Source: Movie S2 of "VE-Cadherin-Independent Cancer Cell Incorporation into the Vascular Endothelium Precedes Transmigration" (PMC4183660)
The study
The authors use an in vitro model of the vessel lining, a monolayer of human umbilical vein endothelial cells (HUVECs) on a fibronectin-coated substrate, and film live tumour cells placed on top of it to learn how they interact with the endothelium, compared with leukocytes.

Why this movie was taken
It follows endothelial junctions while MDA-MB-231 metastatic breast cancer cells are on the monolayer. HUVECs express VE-cadherin-GFP from an adenovirus (green; VE-cadherin is an adhesion molecule at endothelial cell-cell borders). MDA-MB-231 cells were stained beforehand with the lipophilic dye DiIC16 (red). The endothelium is untreated (no TNF-α). Single-panel two-colour fluorescence overlay, live at 37°C. The printed clock gives time after plating the cancer cells, 00:00 to 22:00, read as hours:minutes; 265 frames, so about 5 min per frame if evenly spaced. Scale bar 25 µm. Whether the substrate here is glass or gel is not stated.

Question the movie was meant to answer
How do the cancer cells and the VE-cadherin-GFP at endothelial borders behave over time when the two are together?

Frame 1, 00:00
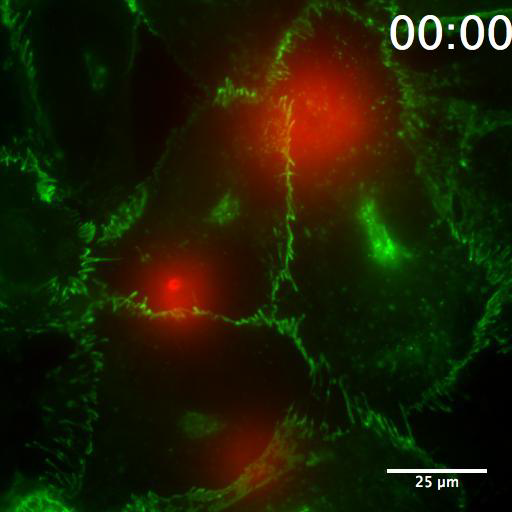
The endothelial cells form a single sheet whose borders are held by VE-cadherin, which binds its twin on the neighbouring cell and couples through catenins to actin. These contacts normally turn over constantly: actomyosin pulls them into spikes perpendicular to the border, while balanced tension leaves them straighter. Leukocytes can open such junctions locally and let them reseal; the experiment asks whether breast cancer cells, without TNF-α activation of the endothelium, do the same, and what becomes of VE-cadherin where they sit.

At plating, the monolayer is joined but under uneven tension. VE-cadherin-GFP runs as a narrow, finely toothed line along the central border, breaks into combs of fingers at others, and spreads into a broad mesh near the lowest tumour cell, probably where two endothelial cells overlap. Compact patches inside cells are probably newly made protein near the Golgi, and scattered puncta may be transport vesicles. Faint borders could reflect low adenoviral expression rather than gaps.

Three MDA-MB-231 cells appear as DiIC16 hazes without outlines, suggesting rounded bodies still above the junctional plane. Two lie over or beside central borders, and VE-cadherin remains traceable beneath them, so I see no tumour-induced opening yet; the small sharp DiIC16 spot may be an early contact.

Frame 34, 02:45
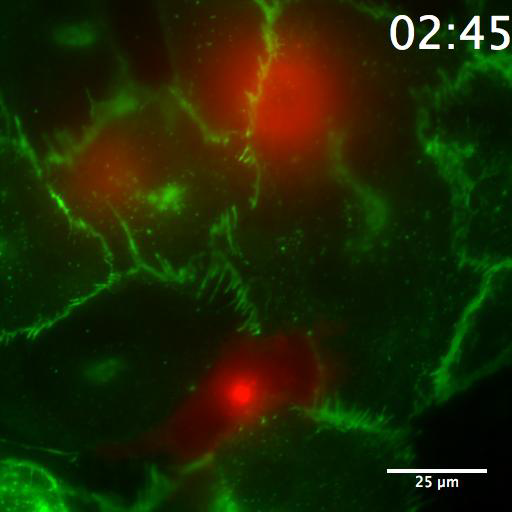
The lowest MDA-MB-231 cell has opened a VE-cadherin contact and is inserting itself into the endothelial sheet. It stayed rounded over the border for about 75 minutes, while the broad VE-cadherin mesh there narrowed to a line and then bunched around it. At 01:25 a small GFP-poor slit interrupts that line, and by 01:30 the tumour cell sends out thin, jagged protrusions in all directions. VE-cadherin strands still cross beside the slit until about 01:50; by 02:00 they are gone and the opening is a clean oval. By 02:45 the tumour cell has stretched to roughly 60 µm.

The protrusions lie sharp in the junctional plane and reach well beyond the opening, past endothelial edges that stay intact. The tumour cell therefore probably reaches the fibronectin and spreads through integrins, partly under the endothelial margins, as it pushes them aside; spreading over them is not excluded.

The other two tumour cells remain blurred and rounded. VE-cadherin persists beside the upper one, and the left one has moved off its original border. Its sharp spot faded without spreading, so my early-contact reading looks wrong; internal dye is likelier. Endothelial borders also shift and break into combs away from the inserting cell, so remodelling alone is not tumour-specific.

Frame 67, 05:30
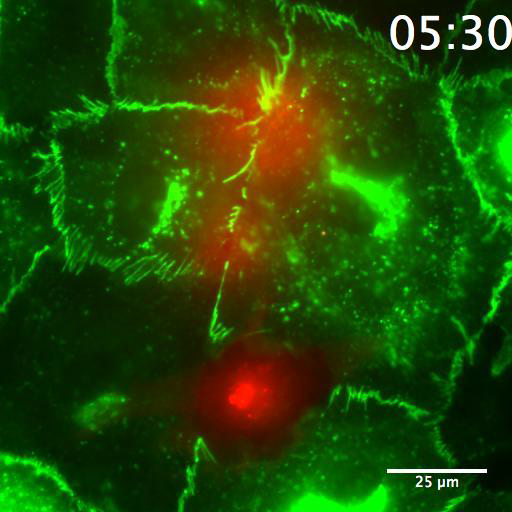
The first tumour cell is holding its place in the endothelial sheet rather than passing through and letting the junction close. Almost three hours on, VE-cadherin contacts above, below and beside its body still end at its margins. Its reach is wider than its opening: a long tail runs under or over a neighbouring endothelial cell without interrupting its signal, and from about 03:45 a thin process extends along the endothelial border above it. After 05:00 the tail shortens and the body broadens, so it is probably pulling on its adhesions as it remodels.

The left MDA-MB-231 cell crawled about 30 µm across an endothelial cell, mostly before 04:10, and stopped at the central border near the upper tumour cell. Both remain blurred, so probably still above the junctions. By 05:30 VE-cadherin there is bunched beneath the upper cell and broken into short pieces beside the other. This could be early opening, but endothelial tension could also do it.

The endothelial cells meanwhile tidy their own contacts. In the upper-left corner a broad, hazy margin, probably one cell overlapping another, draws in and zips into a straight junction between 04:10 and 04:30; the right-hand mesh narrows likewise. Golgi-like patches and puncta of VE-cadherin-GFP brighten strongly, supporting rising adenoviral expression.

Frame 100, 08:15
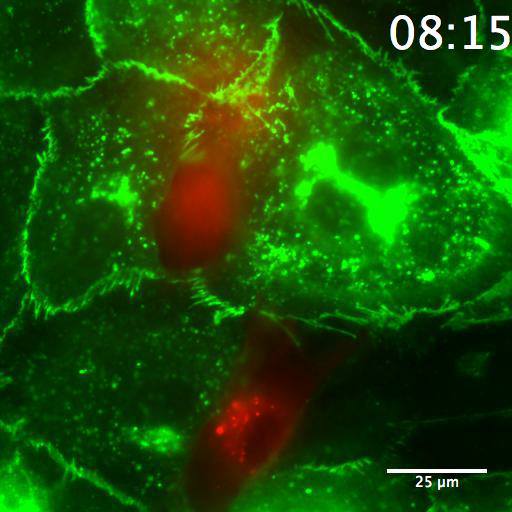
The second MDA-MB-231 cell, the one that crawled in from the left, has now inserted into the endothelial sheet, close to a corner where three endothelial cells meet. At 06:00 the broken VE-cadherin there had largely rejoined, except directly beneath it. At 06:05–06:10 two small GFP-poor pores opened there on either side of a single VE-cadherin strand. By 06:15 the strand was gone and the pores had merged into a sharp-edged hole about 8 µm wide, filled with DiIC16. It grew quickly until about 07:20, then more slowly, to roughly 18 by 27 µm. VE-cadherin ends at its upper and lower poles, suggesting that the tumour cell prises the contact apart, probably gripping fibronectin with integrins.

The upper tumour cell stays blurred but seems to probe. At 05:50–06:15 VE-cadherin beneath it arches around a loop about 9 µm across, only partly dimmed, and by 06:35 it has redrawn a line. It later splays into fingers and spreads into a mesh. A tiny opening that resealed is possible; endothelial bending could also make the loop.

The first tumour cell stays inserted and elongates to about 65 µm or more. Its DiIC16 dims and resolves into puncta around a dark, probably nuclear, oval, consistent with flattening and dye in endosomes. The dark area beside it contains a faint Golgi-like patch, so it is probably a low-expressing endothelial cell rather than a gap.

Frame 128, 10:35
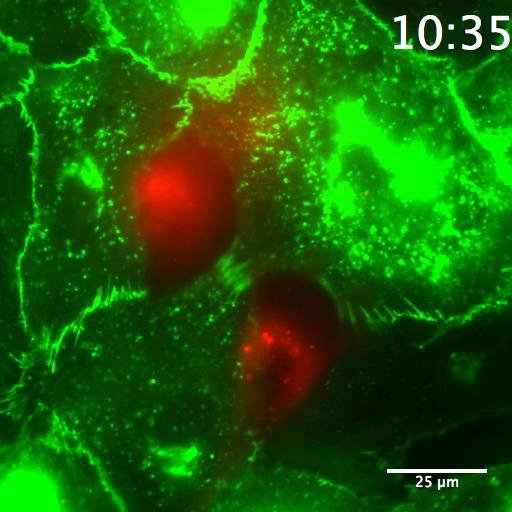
The first MDA-MB-231 cell is now migrating while still embedded in the endothelial sheet. Its blunt front widens first; after about 09:25 its nucleus and puncta advance roughly 10 µm. By 10:35 the broad rear has narrowed into a thin tail that still runs out of view, while endothelial signal fills in over or beside it. This suggests protrusion and front adhesion followed by actomyosin drawing up the rear. The front has driven into the border ahead: VE-cadherin that ran past it as long fingers at 08:15 now stops on either side. A short VE-cadherin strand near the thinned tail may mark endothelial edges rejoining.

The second tumour cell keeps spreading, to about 24 by 38 µm, with junction ends still at its poles. Between the two tumour cells, VE-cadherin is reduced to a short, blurred comb, probably a strained remnant contact. The upper cell remains a haze, and the mesh below it condenses into a thick, unbroken band.

The left endothelial corner, far from any tumour cell, also splays into spikes, so tension there is probably endothelial. Expanding Golgi-like signal suggests VE-cadherin-GFP is still accumulating.

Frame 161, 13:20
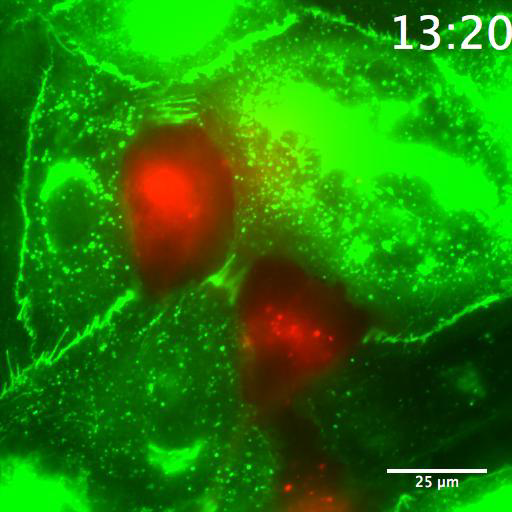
The endothelial junctions repair where only endothelial cells meet, but stay open where tumour cells occupy them. The splayed left corner, away from any tumour cell, sends out long spikes until about 11:30, then tightens into a toothed line. Both inserted MDA-MB-231 cells still interrupt their borders, with VE-cadherin ending at their margins.

Between them, the endothelial contact I called a strained remnant persists, turning from a blurred comb into a compact bundle of fingers. Above the second tumour cell, parallel fingers span a short border, suggesting that the endothelial cells pull against surviving adhesions there.

Behind the first tumour cell, the VE-cadherin strand becomes a ladder by 11:30, supporting endothelial rejoining beside its thin tail, which still lies there. The ladder holds until about 12:55 and is lost by 13:05. Another DiIC16-labelled cell arrives there, preceded by a dark, GFP-poor zone that is probably its thin front, although a gap is possible.

The upper tumour cell remains a blurred haze, increasingly hard to judge over the strengthening Golgi-like signal.

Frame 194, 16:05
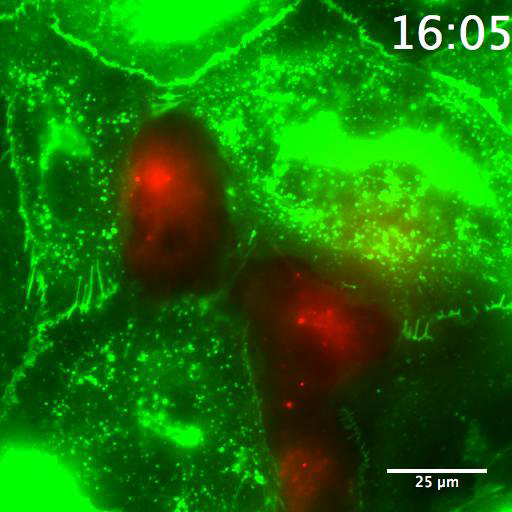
The third inserted tumour cell now fills the gap-like zone behind the first, where DiIC16 puncta spread into the dark area by 16:05. Thin, beaded VE-cadherin tracks line both flanks, so it was indeed a tumour front, separating two endothelial cells. The first cell's thin tail, still visible alongside at 13:35, can no longer be told apart by about 14:05.

The first MDA-MB-231 cell pushes about 8 µm further along its border, where the line ahead breaks into a comb and short pieces. Between it and the second cell, endothelial fingers survive stretched until 15:10, then dwindle to a few strands: the contact is probably failing under strain. The second cell barely widens, but its dye dims and a dark, probably nuclear, oval appears, suggesting flattening.

The upper tumour cell's haze, hard to judge earlier, crawls steadily about 30 µm across an endothelial cell without interrupting its signal, so insertion is not inevitable.

Left of the second cell, the three-cell corner shifts roughly 10 µm toward it by 15:10; the border opens into a mesh, then spikes, but stays joined, consistent with endothelial tension.

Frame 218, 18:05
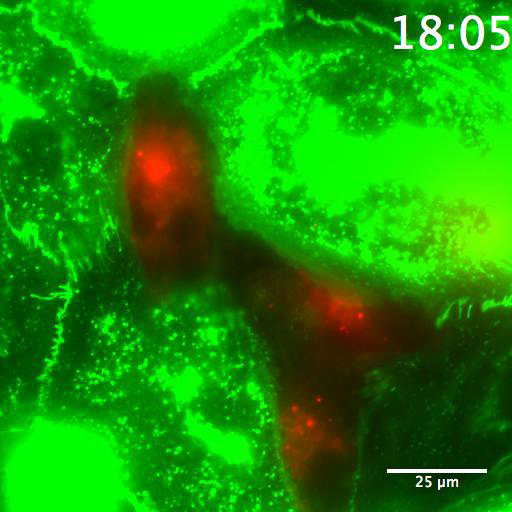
The second MDA-MB-231 cell has opened another endothelial junction, turning one insertion site into a longer breach. Its upper end advances roughly 9 µm while its lower end barely moves. VE-cadherin above it is an unbroken V at 16:25, arches over the advancing tip by 16:45 and is interrupted from 17:05, with ends about 18 µm apart by 18:05. The tumour cell probably pushes a protrusion into this multicellular corner, where endothelial adhesion may be weaker.

The strained contact between the first and second tumour cells lasts as a bright, thin strand until 17:45, then goes as the first cell's dark extension reaches its neighbour, supporting failure under load. A faint, narrow band of GFP still separates the two tumour cells, perhaps a last sliver of endothelial membrane or haze from the bright neighbour. The first cell also extends about 10 µm the other way, and the third follows close behind, so tumour cells now replace a chain of endothelial contacts.

The uninserted tumour cell crawls almost 30 µm further above an endothelial cell. The left endothelial corner shifts again; its border remodels from spikes to a toothed line, and the comb toward the second tumour cell thins only at the end.

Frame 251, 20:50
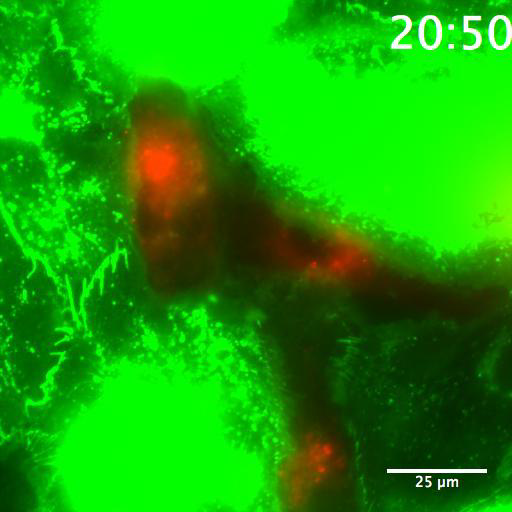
The first MDA-MB-231 cell keeps driving along the endothelial border ahead of it, stretching from a triangular body of about 60 µm into a spindle of at least 75 µm that reaches out of view. The VE-cadherin comb ahead of its leading tip retreats about 15 µm, keeping its teeth, and passes out of view near 20:35. The contact is thus opened progressively from one end, probably because the advancing cell strains the nearest cadherin bonds until they let go.

The endothelium advances where the tumour cell has narrowed. From about 18:55, between the spindle and the third cell, dim, ruffled endothelial edges bearing VE-cadherin-GFP spread into space the first cell's body had filled, and a flanking endothelial edge grows a comb of short fingers. The third cell draws its DiIC16 puncta back about 10 µm and its dark front narrows. This looks like partial recovering of the vacated area, over or under a thin tumour front, but no continuous VE-cadherin line shows resealing.

The second cell stays put. Beside it, the left corner splits near 19:00, draws its arms together by 20:20 and ends as a spiked Y. The comb toward the second cell re-forms strongly, so its thinning at 18:05 was remodelling rather than failure.

VE-cadherin-GFP brightens sharply inside endothelial cells after 19:30, probably through overexpression; saturation now hides the breach's right edge and the uninserted cell.

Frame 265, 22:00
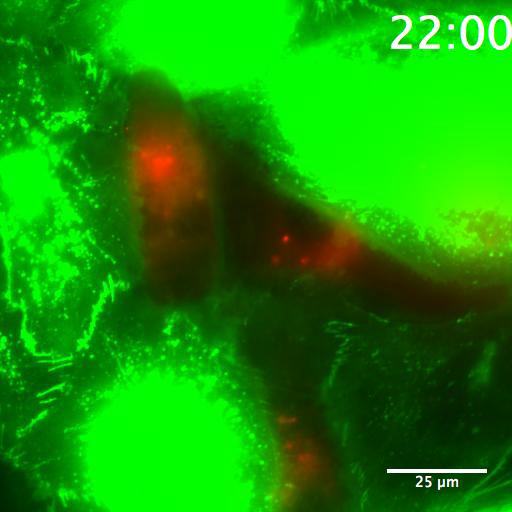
The endothelial cells are still rebuilding the junctions they share, while the breaches around the three inserted MDA-MB-231 cells stay open. At the left corner, VE-cadherin splits into long parallel spikes by 21:15, then regroups from 21:35. By 22:00 the pointed Y has become a U with a base roughly 12 µm wide, and the comb toward the second tumour cell has thickened into a toothed line. Actomyosin probably pulls the contact apart locally while surviving cadherin clusters let it re-form.

The second tumour cell barely moves. The first remains a long spindle with its front beyond view, and a thin line of GFP between these two cells sharpens, perhaps a trapped endothelial sliver. Along the first cell's lower flank the dim, ruffled endothelial edges persist with broken VE-cadherin fragments. Around the third, the endothelial edges shift sideways, but no VE-cadherin line crosses its dark front, so the endothelium crowds the tumour cells without sealing them off.

So tumour cells replace endothelial contacts for many hours, the first for more than 20. In other work neutrophils cross a HUVEC layer within minutes (PMC8437435). Without depth views, contact with fibronectin remains inferred.

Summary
Endothelial cells hold their sheet together with VE-cadherin, which binds across each border and couples to actin. Actomyosin continually pulls these contacts into spikes, which then regroup into lines, even far from tumour cells (left corner, 10:35–13:20 and 21:15–22:00). At 00:00 the MDA-MB-231 cells lie blurred above traceable junctions. The first opens a slit in a border at 01:25, sends out thin protrusions and has flattened by 02:45. The second crawls to a junction and inserts from 06:05, through two small pores that merge. Both probably spread by gripping exposed fibronectin, partly beneath endothelial margins. A third comes into view already inserted near 13:05, beside the first cell's trailing tail. Inserted tumour cells remain motile: the first drives along its border from about 09:25, and the second opens a multicellular corner at 16:45–17:05. The bright endothelial contact between these two stretches for hours and is lost after 17:45. By 20:50 the first is a spindle of at least 75 µm, and endothelial edges spread into part of the space it vacated. A fourth tumour cell probes a junction, then crawls over the endothelium without inserting while I can follow it. VE-cadherin-GFP accumulates inside endothelial cells, eventually hiding some borders.

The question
Three tumour cells insert between endothelial cells and replace their contacts, rather than crossing and letting junctions close. VE-cadherin is interrupted where they sit, ends at their margins and keeps remodelling elsewhere. Closure is partial or brief: a small loop under the fourth cell closes by 06:35, a ladder forms behind the first cell but is lost by 13:05, and late endothelial spreading beside the first draws no continuous junction. The 01:25–02:45 frames show the first insertion, 06:05–08:15 the second, and 13:20, 18:05 and 22:00 their persistence and joining into a chain. The movie answers the behavioural question clearly for these cells. In a companion phase-contrast movie of the same cell types, on glass, most rounded tumour cells also disappear from view as bright bodies between about 3 and 10 hours. The mechanism is only partly answered: without depth views, I cannot prove fibronectin contact, or tell whether VE-cadherin is pushed aside, unbound or internalised. Neither movie contains leukocytes for comparison.

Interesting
1. Multicellular corners may be weak points. The second tumour cell inserts near one and later opens another; leukocytes are known to favour such corners (PMC11294460). Confidence is low to moderate, from one cell. Mapping many insertions against corner positions, compared with random placement, would test it.

2. The endothelial contact between the first two tumour cells becomes a finger bundle, thins and loses its bright strand only hours later (10:35–17:45), suggesting that cadherin adhesions resist load before failing. A faint GFP band remains between the tumour cells. I am fairly sure of the sequence, less of the force. Traction microscopy, a VE-cadherin tension sensor, or laser cutting of the bundle would test it.

3. The third tumour cell arrives beside the first cell's tail, and the endothelial ladder there is lost within about ten minutes (12:55–13:05). An open or freshly rejoined border, or the tail itself, may guide later cells, although chance could explain it. Confidence is low. Tracking cells near laser-made gaps, with and without a leading tumour cell, would separate these, ideally at low VE-cadherin-GFP expression.

